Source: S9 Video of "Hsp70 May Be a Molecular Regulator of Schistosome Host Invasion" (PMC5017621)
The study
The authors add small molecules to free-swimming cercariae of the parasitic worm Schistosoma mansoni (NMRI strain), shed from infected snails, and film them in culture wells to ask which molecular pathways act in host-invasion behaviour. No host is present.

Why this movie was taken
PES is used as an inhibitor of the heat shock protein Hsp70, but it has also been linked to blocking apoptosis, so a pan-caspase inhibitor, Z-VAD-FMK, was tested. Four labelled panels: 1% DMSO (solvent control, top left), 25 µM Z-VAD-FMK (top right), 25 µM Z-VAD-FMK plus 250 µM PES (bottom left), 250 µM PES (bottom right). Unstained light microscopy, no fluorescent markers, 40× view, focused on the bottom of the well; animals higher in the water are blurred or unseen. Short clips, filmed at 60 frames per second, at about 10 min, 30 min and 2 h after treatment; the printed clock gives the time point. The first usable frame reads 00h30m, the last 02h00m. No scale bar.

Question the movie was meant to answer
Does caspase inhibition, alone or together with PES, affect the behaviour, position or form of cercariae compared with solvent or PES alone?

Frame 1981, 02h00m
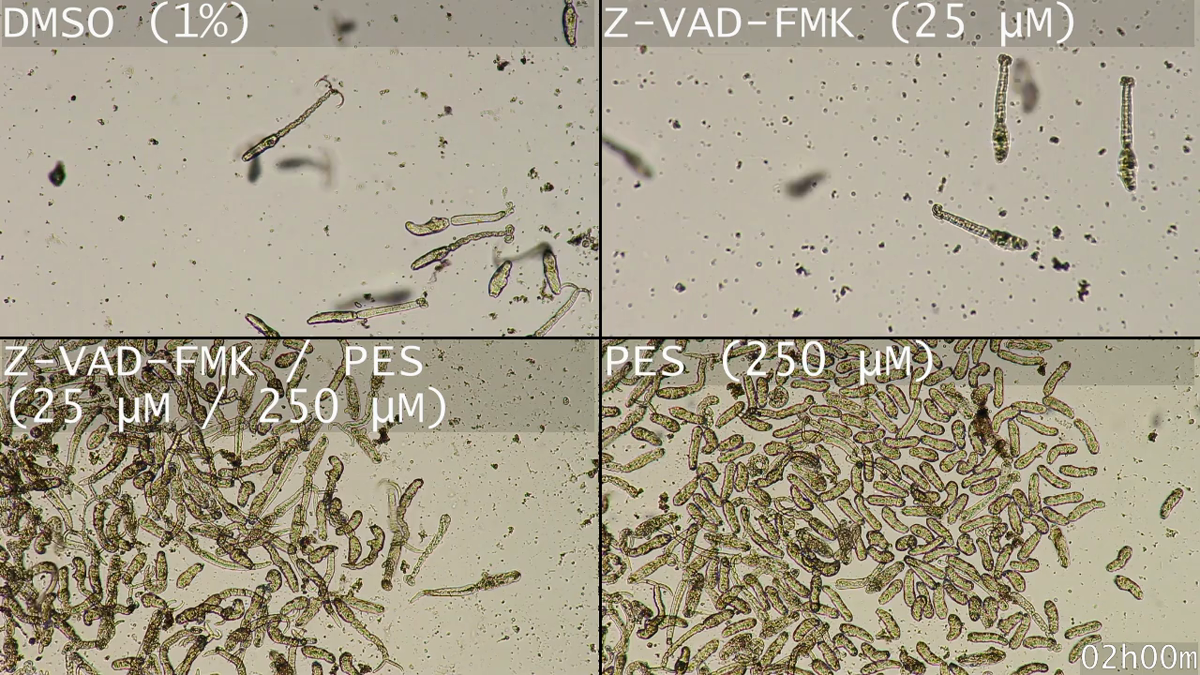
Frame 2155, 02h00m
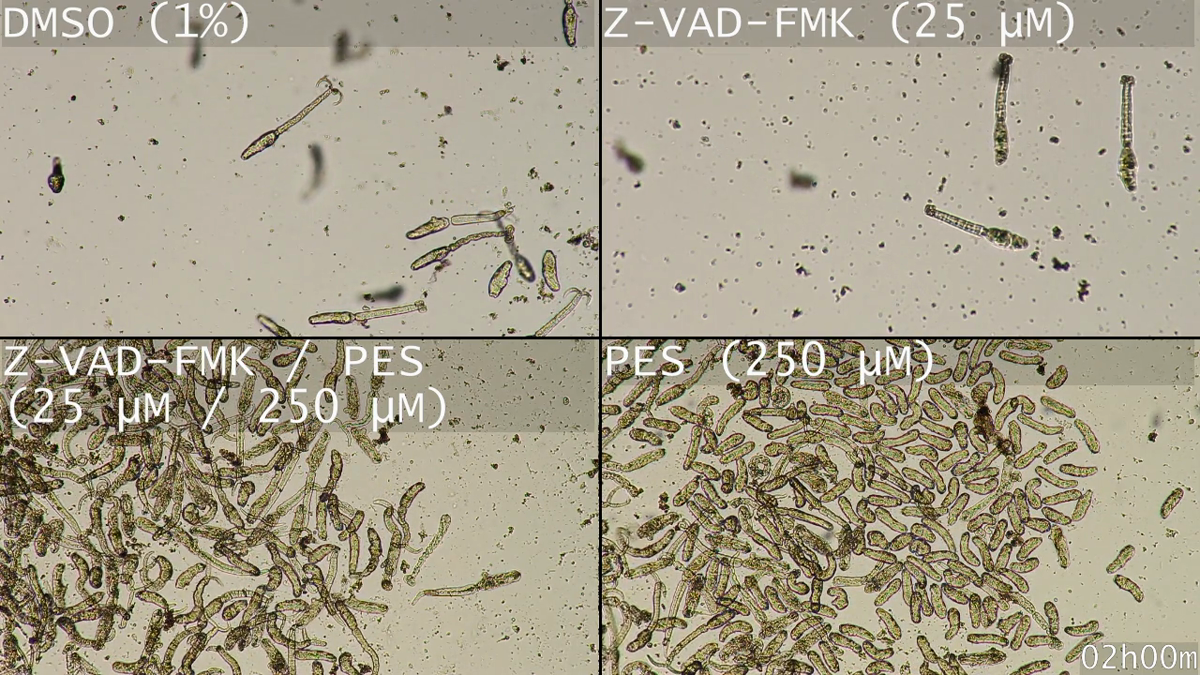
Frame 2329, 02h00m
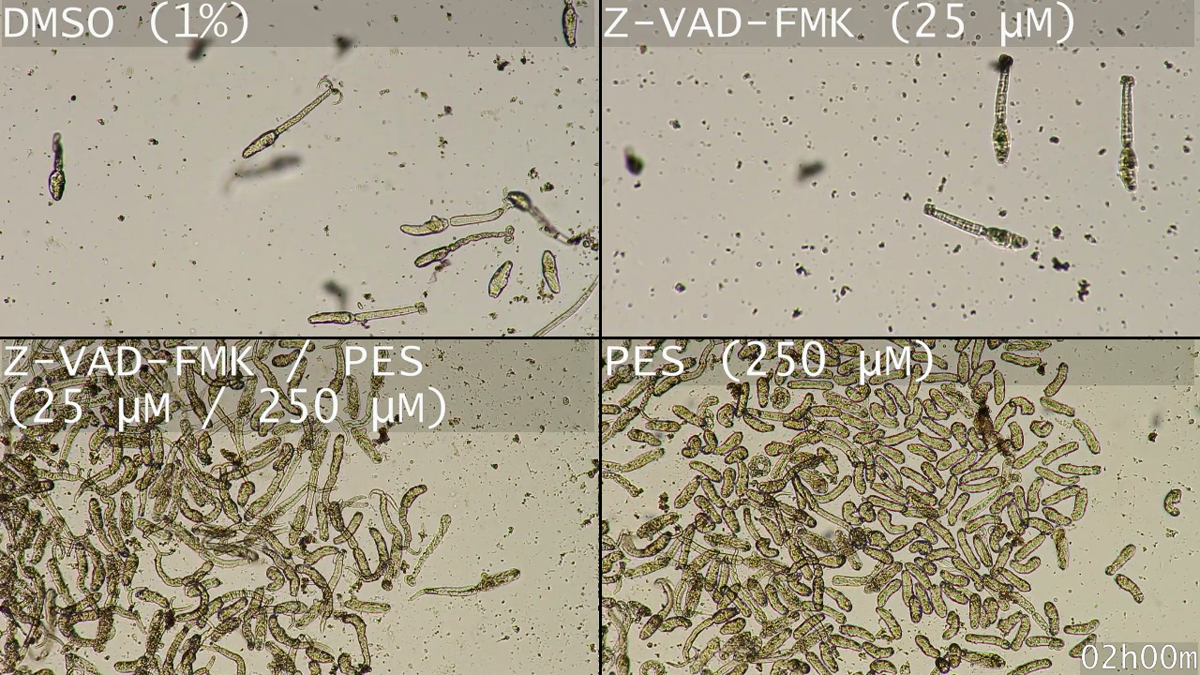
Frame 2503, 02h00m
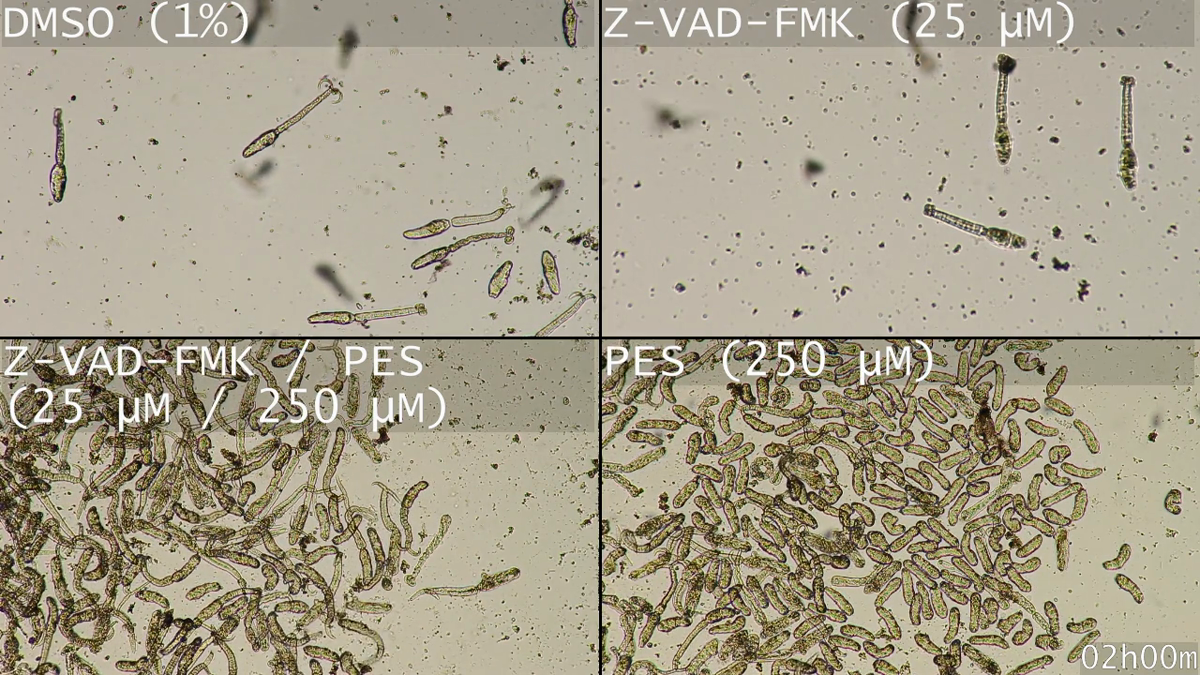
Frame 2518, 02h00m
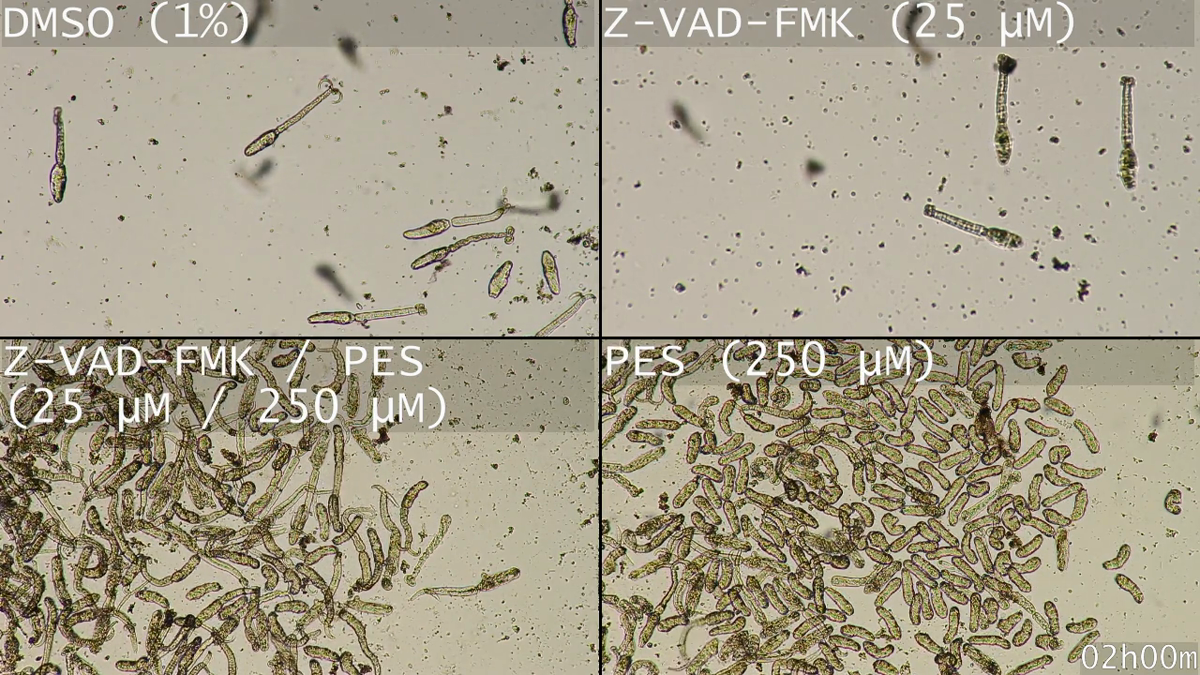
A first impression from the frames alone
More tails stay attached at 2 h when Z-VAD-FMK accompanies PES. Frames: the PES-alone field is mostly short tailless bodies with a minority of tailed larvae. The combined field holds many long, tailed larvae with some tailless bodies. At 30 min both wells had mostly tailed larvae and looked alike. Inference: caspases or other cysteine proteases hit by Z-VAD-FMK might weaken the head-tail junction, so tail loss could be separable from the writhing, which Z-VAD-FMK did not change. The alternative is well-to-well or field-to-field variation: there is one field per well, and the notes record another PES-alone well that keeps many tails at 2 h.

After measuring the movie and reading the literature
Tails kept at two hours: drug or well?
In one field per well, 17 of 33 countable parasite larvae given PES plus a caspase blocker still had tails at two hours against about 8 of 94 given PES alone, but PES-only wells in other movies also keep many tails then (about 31 of 40 and 9 of 18), so no drug effect is shown.

The test that would decide this, whole-well counts in replicate shed-matched wells, cannot be run: the combined treatment was filmed in one well. The nearest available test, PES alone in other movies, came out against a drug reading.

When a schistosome cercaria becomes a schistosomulum it sheds its tail. PES makes larvae settle, writhe, clump and eventually lose their tails without a host. The first reader noticed that at two hours larvae given PES plus the caspase inhibitor Z-VAD-FMK seemed to keep more tails than larvae given PES alone.

That contrast is there. In the combined field 17 of 33 larvae that could be followed to the rear end had tails. In the PES-alone field it was 2 of 59 on the right and about 6 of 35 on the left, about 8 of 94 together. It persists through the clip, with similar focus and field-level movement. The counts are by eye, unblinded and avoid the densest areas. An automatic measure failed.

The same dose of PES alone does not give one fixed outcome. At the 2 h label the S4 well had tails on 31 of 40 countable larvae, and a blurred part of the S2 field about 9 of 18. The S8 well was clumped with visible tailed larvae, too small to count. The combined well lies inside this spread. The paper gives 1-3 hours for tail loss and says timing differs between sheds.

Some evidence goes the other way. The authors call timing consistent within a shed, and the wells of one movie were probably shed-matched (inference), so the other movies are imperfect controls. Figure 2L, PES alone at 1 h 42 min, is also mostly tailless, so the S9 PES well is not unique. The combined field had more settled larvae at 10 minutes, so it was not obviously late. Both fields include a mat edge. These keep a drug effect possible, at about 17-20%.

Mechanism is untested: no protease activity was measured. A cathepsin route is further weakened by low cathepsin B-like activity in this species' cercarial glands.

The paper says only that co-treated larvae settled as with PES alone. Figures 2-4 contain no Z-VAD-FMK. Its praziquantel result already suggests settling and tail loss can be separated. Searches found no test of caspase inhibition on tail loss. I class the finding as most likely sampling variation between single wells: a real difference without a shown cause.

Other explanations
1. Z-VAD-FMK slows PES-induced tail loss by any route, cathepsins included (about 20%). For: 17 of 33 against about 8 of 94 in the same movie, with no lag in settling at 10 min. Against: one well and one field each; inside the PES-alone range; no caspase or other protease activity measured.
1a. Within rival 1, block of cysteine cathepsins (about 5%). For: Z-VAD-FMK can hit cathepsins (general knowledge). Against: S. mansoni uses mainly serine elastase for skin entry and S. japonicum glands have about 40-fold more cathepsin B-like activity; nothing I opened links cathepsins to tail detachment.
2. Different solvent load, larval number or real filming time between the wells (about 10%). For: clock labels are nominal; Fig 2 gives 1 h 42 min and 51 min. Against or untested: final DMSO and exact S9 times were not found in the passages read.
3. Focus, compression or labels: rejected as the cause.

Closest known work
PMC5017621 (opened, source, nearest): same wells, reports settling only, and already separates settling from tail loss using praziquantel. What would be left as new is only retained tails with Z-VAD-FMK plus PES, and that is unproven.
PMC6107106 (opened): review of helminth cysteine proteases; about skin penetration, not tail loss.
PMC7644097 (opened): S. japonicum cathepsin B2 inhibited by E-64 and linked to skin invasion; no tail result in the passages found.
PMC8275615 (opened): head and tail transcriptome and proteome; no caspase tail result in the passages found.
PMC5119855 (not opened): apoptosis in adult worms after curcumin; different stage.
Seven searches showed no paper on caspase inhibition and cercarial tail loss; the search covers titles and abstracts in PubMed Central only.

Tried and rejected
Automatic segmentation and skeleton width as a tail measure: bodies fused and focus shifted widths between movies, so it was dropped. Focus or display difference: rejected. Mat edge against interior as sole cause: weakened, since both fields include an edge. Combined well simply slower: not supported at 10 min. Dead larvae retaining tails: not supported at field level. Figs 3 and 4 as extra PES-alone counts: too small to score. S8 count: too small to score.

